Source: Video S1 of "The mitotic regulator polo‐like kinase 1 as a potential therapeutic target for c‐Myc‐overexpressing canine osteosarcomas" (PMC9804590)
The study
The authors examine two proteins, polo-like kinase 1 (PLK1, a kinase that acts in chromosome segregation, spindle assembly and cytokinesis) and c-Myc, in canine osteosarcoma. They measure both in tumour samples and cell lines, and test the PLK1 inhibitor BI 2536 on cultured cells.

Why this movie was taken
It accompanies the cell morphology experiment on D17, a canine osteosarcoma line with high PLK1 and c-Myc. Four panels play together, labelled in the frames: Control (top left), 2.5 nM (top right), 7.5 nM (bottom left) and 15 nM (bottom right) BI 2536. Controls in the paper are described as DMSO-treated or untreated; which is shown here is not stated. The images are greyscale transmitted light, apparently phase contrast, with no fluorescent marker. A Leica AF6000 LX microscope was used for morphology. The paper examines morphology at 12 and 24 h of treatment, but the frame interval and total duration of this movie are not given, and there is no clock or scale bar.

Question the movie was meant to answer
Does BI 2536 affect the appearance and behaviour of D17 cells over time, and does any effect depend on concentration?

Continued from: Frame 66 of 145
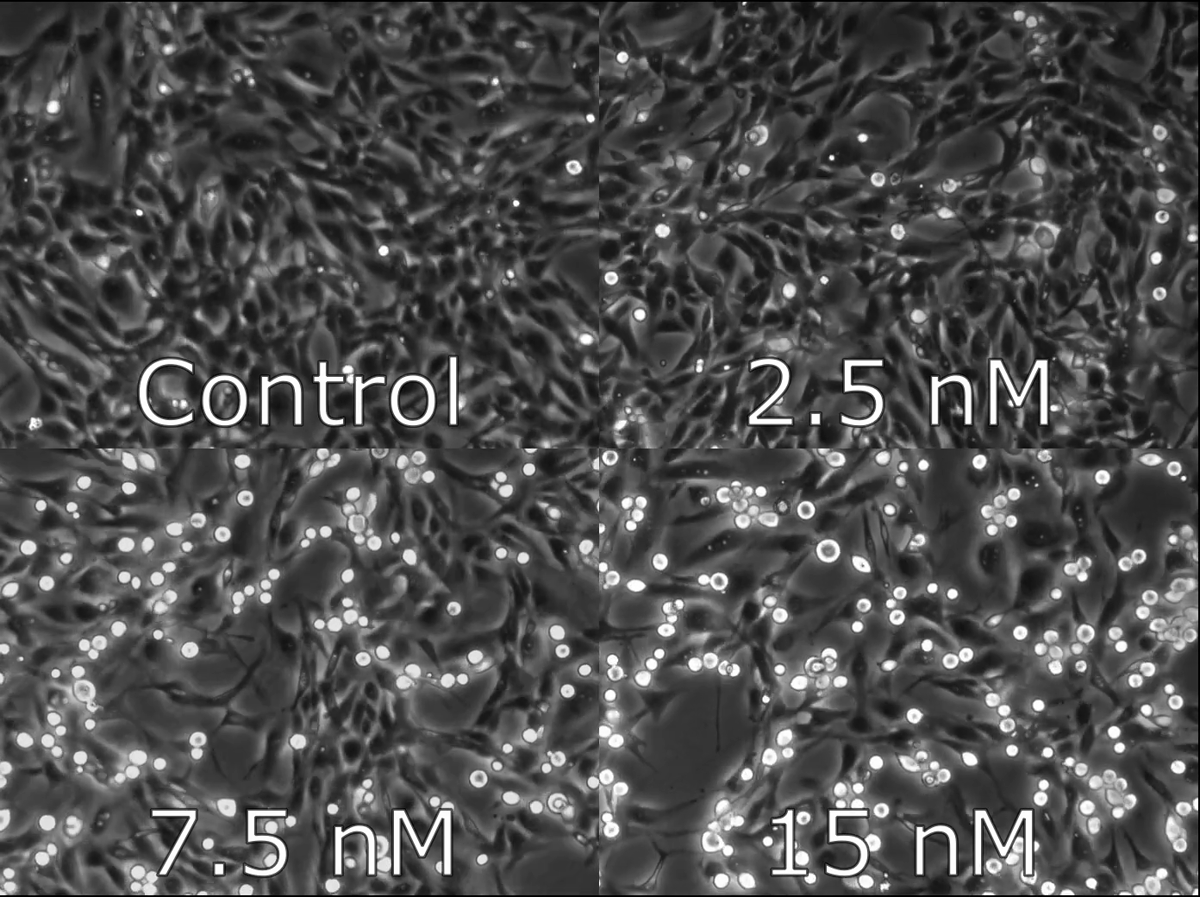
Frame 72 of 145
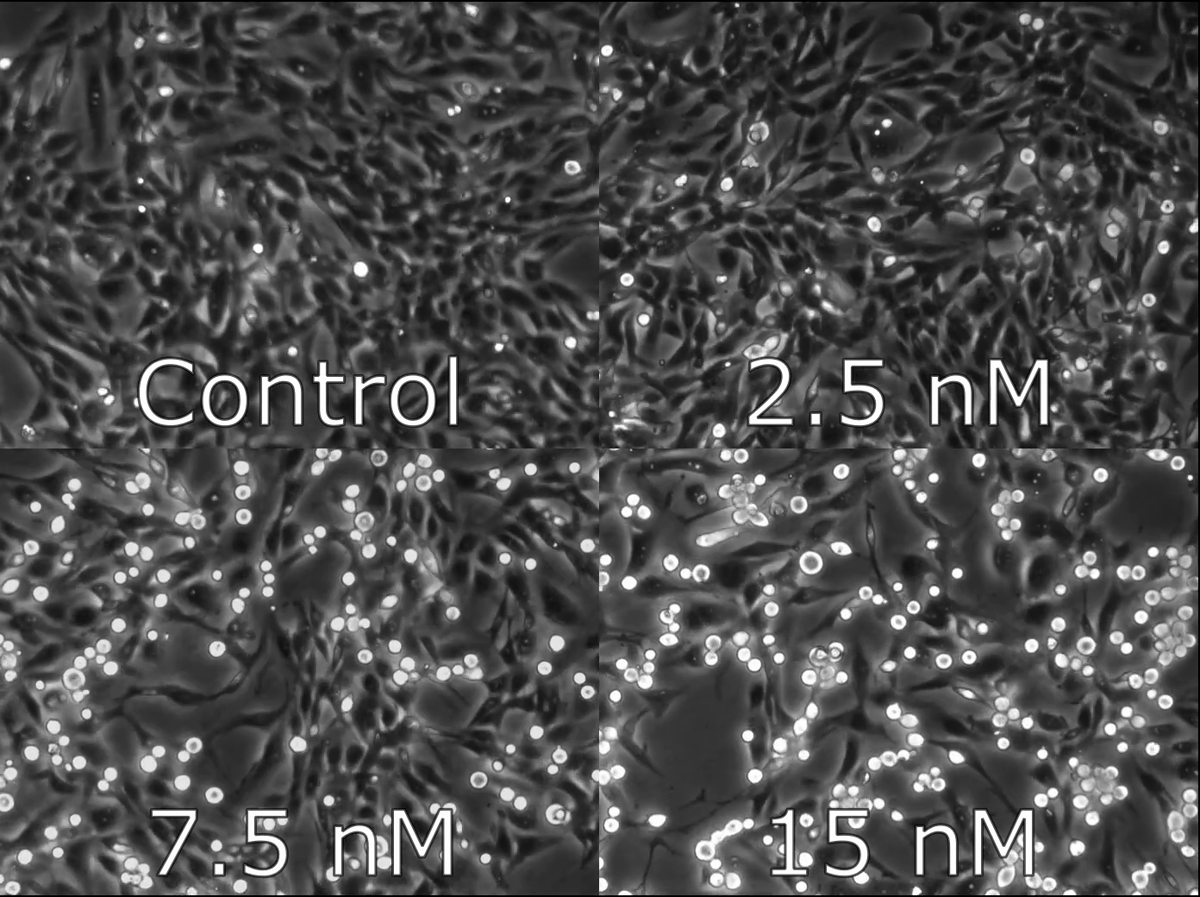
The 7.5 and 15 nM cultures stay in the same regime, holding most rounded cells while some change form. At 15 nM the large sphere that contracted earlier remains undivided throughout, consistent with continued mitotic arrest. Its bright ovoid neighbour keeps its tapered ends and does not fully round, so not every bright cell is necessarily mitotic.

Beside one round 15 nM cell, two flat neighbours draw in one after the other, each turning pale and then bright within a frame or two, and the three end in a row. A group can therefore grow by successive rounding of adjacent cells, without any cleavage. A small lobed group nearby that had looked pale and granular shows bright spheres again, so paling alone is not a reliable sign of death.

Round cells at 7.5 nM also persist. Control cells keep a nearly continuous layer, with scattered bright cells coming and going, while gaps remain at the higher doses, as expected if few divisions yield daughters that respread. The 2.5 nM culture still has modestly more round and pale, thin-rimmed cells than control, consistent with a weak effect.

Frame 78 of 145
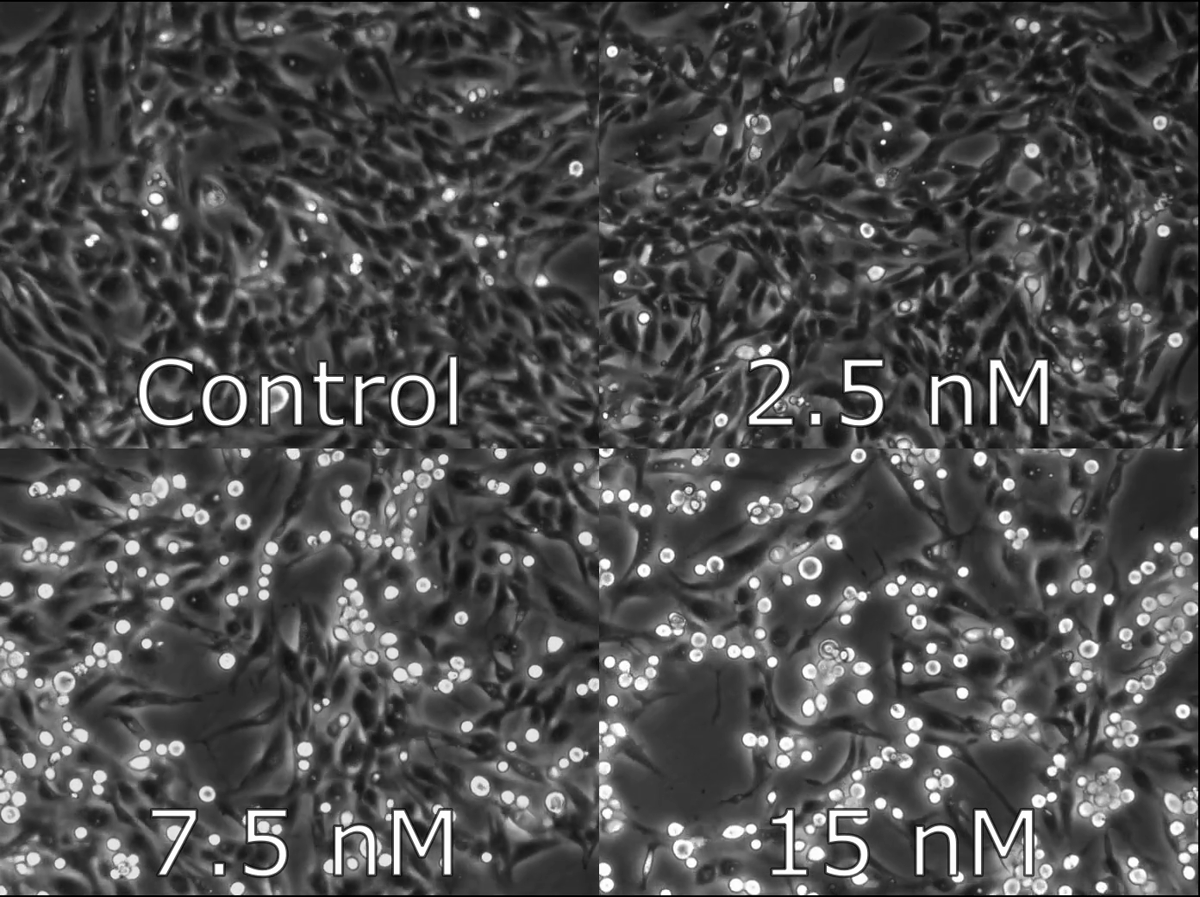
The 15 nM culture remains dominated by cells that round up and do not productively divide, while its lobed groups rearrange. Near the upper edge, one grape-like group gives way within about a frame to two separate groups, each still lobed at the end, and the long pale body beside it is gone. Such quick separation suggests that at least some lobes are loosely attached cells or fragments rather than one failed cleavage. Another group farther down develops a fuller rosette of lobes, still compatible with aberrant cleavage or blebbing. The large sphere stays undivided, so probable arrest continues, and gaps between spread cells widen above it as cells pull away or round up without being replaced.

The 7.5 nM culture also keeps its rounded cells, some now gathered in a dense column.

Control cells show more bright singles and pairs by the end, probably new divisions, while those at 2.5 nM show fewer round cells. The two now look similar, which weakens my earlier suggestion of a mild mitotic delay at 2.5 nM.

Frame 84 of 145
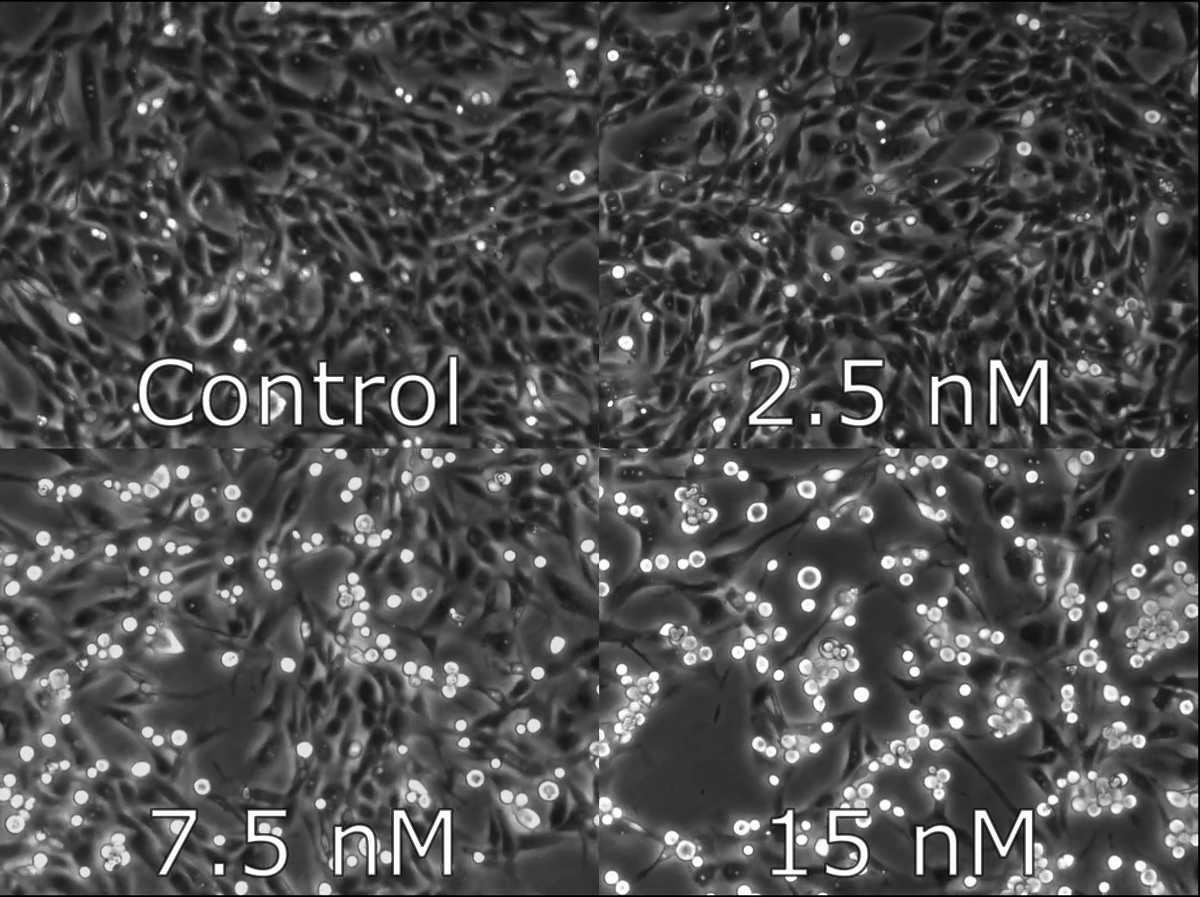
The 15 nM culture's rounded cells are increasingly gathering into clumps, while few, if any, return to the spread state. Near the upper edge, the two lobed groups come back together as one within about three frames, leaving ring-like spheres beside them that stay undivided. This reversal of the earlier separation supports loosely adherent cells or fragments over a single failed cleavage there. Toward the far side, several round cells collect over a pale spread cell late in the interval, and others line the bare patch. Weakened substrate attachment with retained cell-cell contact could explain this, or the remaining spread cells may drag them along as they move. The large sphere still does not divide, consistent with continued arrest or a cell already dying.

At 7.5 nM the dense column loosens and lobed groups persist, so rounded cells rearrange there too without much recovery.

Control cells end with fewer bright rounded bodies, again slightly fewer than at 2.5 nM; this fluctuating gap is poor evidence for a low-dose delay.

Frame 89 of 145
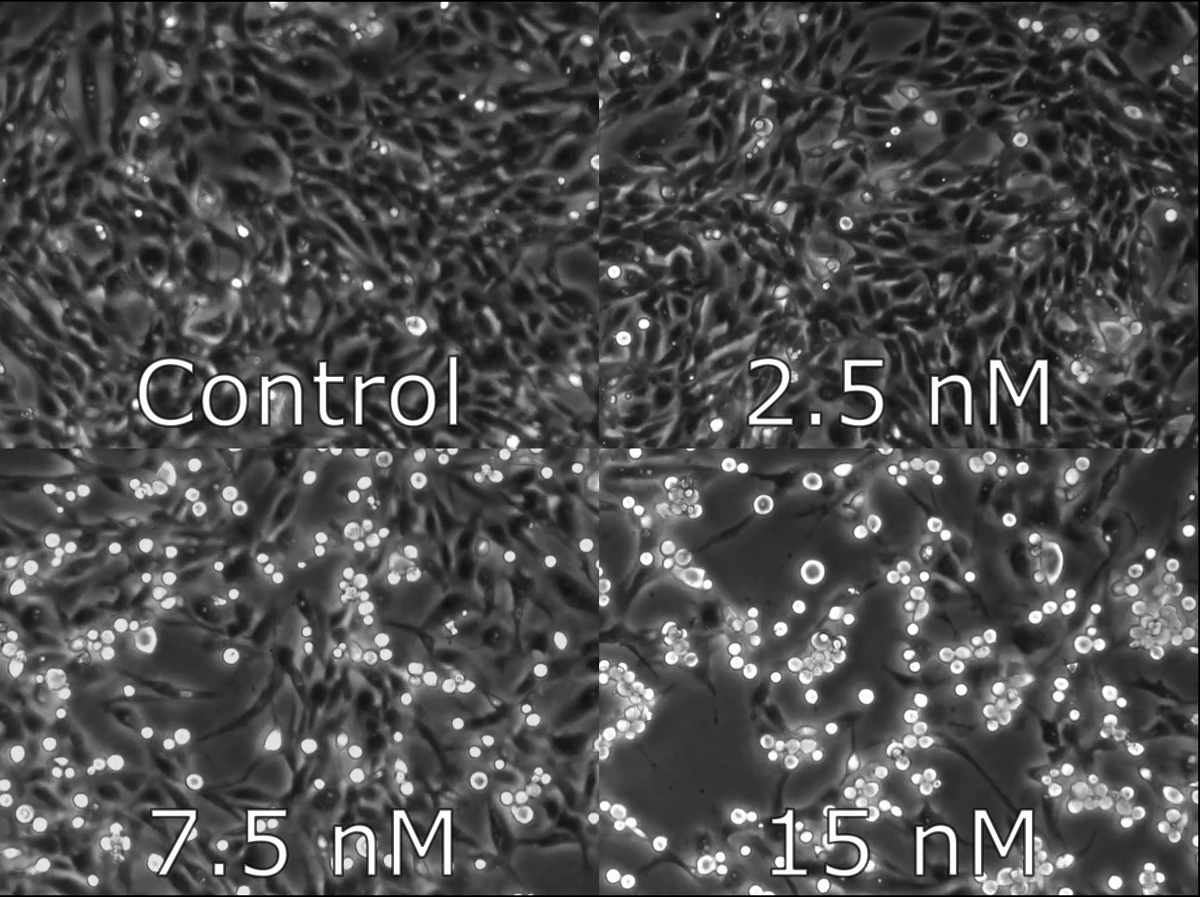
The 15 nM culture is still losing spread cells, and their contraction appears to help gather the rounded ones. Toward the near edge, a large flat cell draws in over the last few frames, changing abruptly into a bright, tapered body and leaving bare substrate; nearby round cells shift with it and end strung along it. This favours dragging by contracting neighbours, at least here, over active clumping. Mitotic entry or loss of adhesion could drive the contraction, and the cell has not become a sphere. Another large cell toward the far side thickens into a bright crescent that then persists, so it too is pulling up incompletely. The large sphere remains undivided.

At 7.5 nM round cells persist, and a new lobed group forms beside the upper cluster.

One control cell with a bright, horseshoe-like edge dims, probably flattening again, while another rounds up. At 2.5 nM a hazy, crumpled patch with small round bodies appears, perhaps a large cell retracting or dying, but the layer stays nearly continuous.

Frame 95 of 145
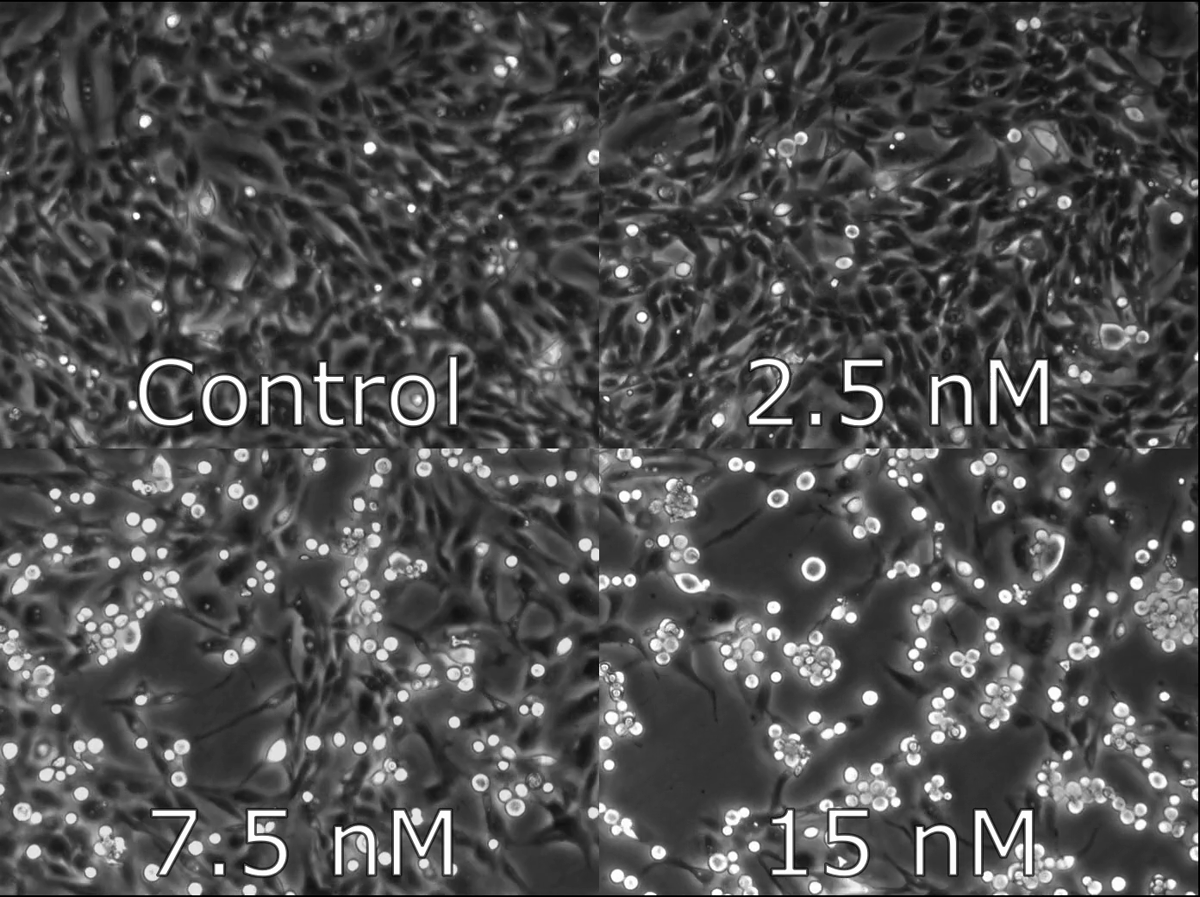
The 7.5 nM culture is now losing spread cells much as the 15 nM culture did. Its central gap widens as cells along the edge draw in, and loosely strung round cells there gather into a compact cluster beside a bright, tapered cell. With few divisions yielding daughters that respread, each contraction probably leaves substrate that nobody refills.

At 15 nM the central lobed group tightens into a rosette within about two frames and then persists, while a nearby column spreads into an arc, so rounded cells keep being rearranged. The crescent-shaped cell stays incompletely retracted, with several small spheres appearing in its hollow; they could be its own blebs or trapped neighbours. The large sphere still does not divide.

At 2.5 nM the crumpled patch resolves into a bright, contracted body flanked by spheres, which favours retraction, and a second pale patch appears abruptly elsewhere. A minority may be failing at this dose, but its layer, like the control's, stays nearly continuous.

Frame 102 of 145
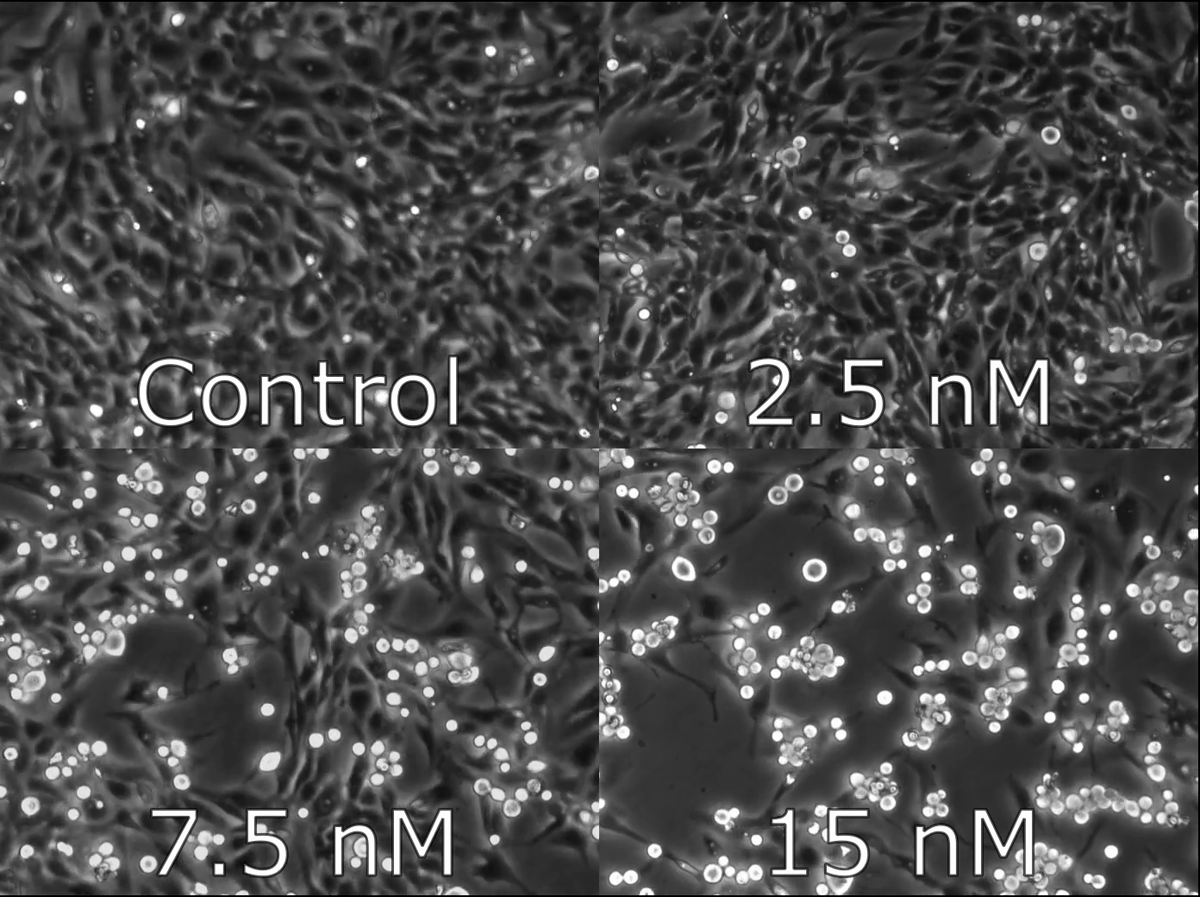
The 2.5 nM culture now shows single cells going wrong inside a layer that still holds together. The pale cell noted last time draws in within a few frames to a ring-like sphere that stays undivided, so it was rounding up, perhaps into a slow mitosis. The contracted body nearer the panel's lower edge keeps its shape, then breaks within about a frame into a row of lobes. That speed favours blebbing or aberrant cleavage over gathering of neighbours. This could be a partial PLK1 effect, but a few cells prove little.

At 15 nM the crescent-shaped cell becomes smaller and rounder, continuing its retraction. The large sphere still does not divide. A few small bodies now look shrunken and granular, which suggests death, while other round cells are restrung into a column.

At 7.5 nM rounded cells persist around the open gap. Control cells remain nearly continuous, with few bright bodies.

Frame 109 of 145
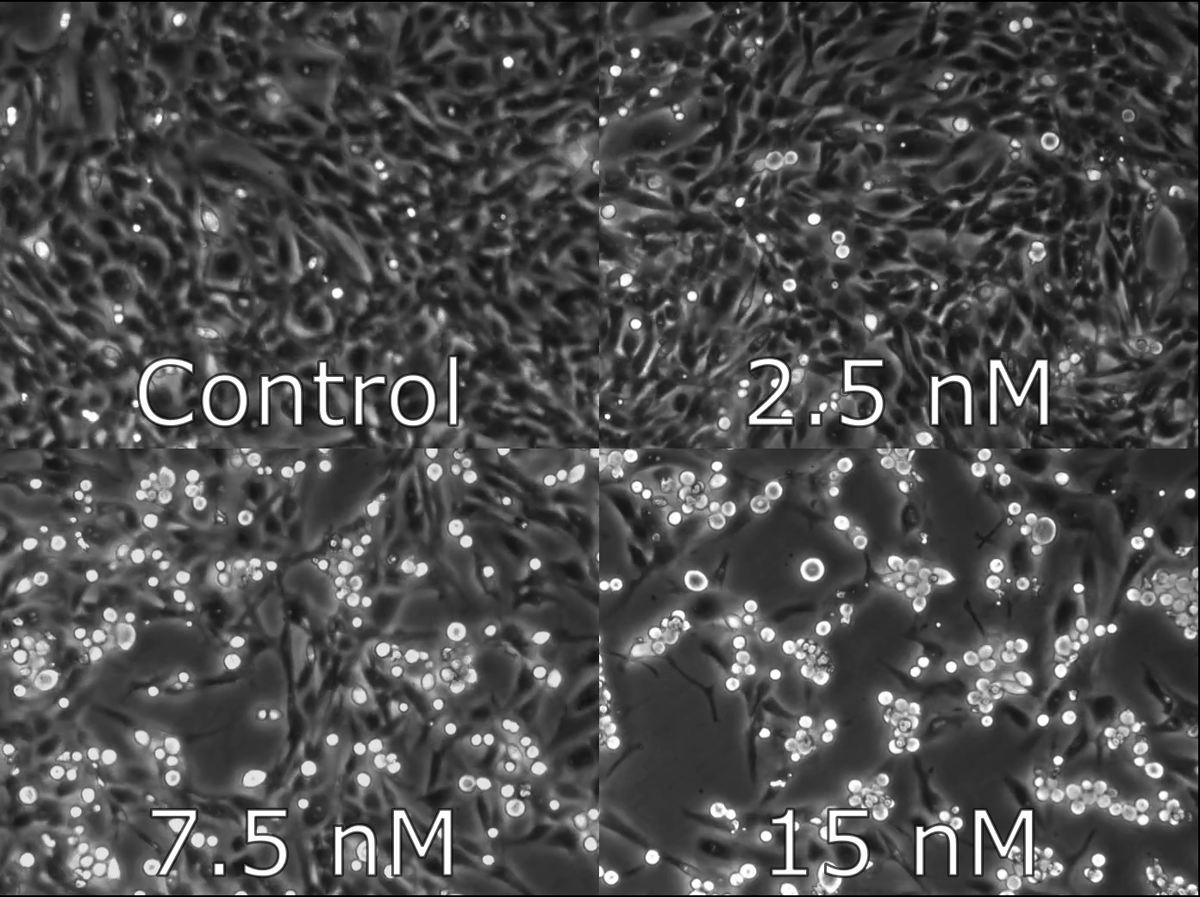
The 15 nM culture keeps losing spread cells, and here one contraction seems to gather round cells as it happens. Above the central rosette, loosely strung spheres draw together; a pale, tapered body then appears beside them and shortens into the group within about two frames. This supports dragging by a retracting cell over cleavage of one cell. In the rosette itself, a large lobe abruptly gives way to smaller, granular ones and does not return, so that cell is probably fragmenting and dying. Across the bare substrate from the large undivided sphere, the cell that had contracted abruptly into a tapered body is now nearly spherical, so its retraction does end in rounding, only slowly.

At 7.5 nM a cell beside the gap's far cluster contracts abruptly and becomes a ring-like sphere. In the central gap, a cell that has been round for several frames becomes a tight pair just before the end, probably a division despite the drug.

At 2.5 nM the row of lobes shrinks to a few dim bodies, and one pale round cell turns lumpy and crumpled, suggesting death or detachment rather than recovery. The ring-like cell followed earlier stays round and undivided. The surrounding layer, like the control's, remains nearly continuous, so such failures are still a minority.

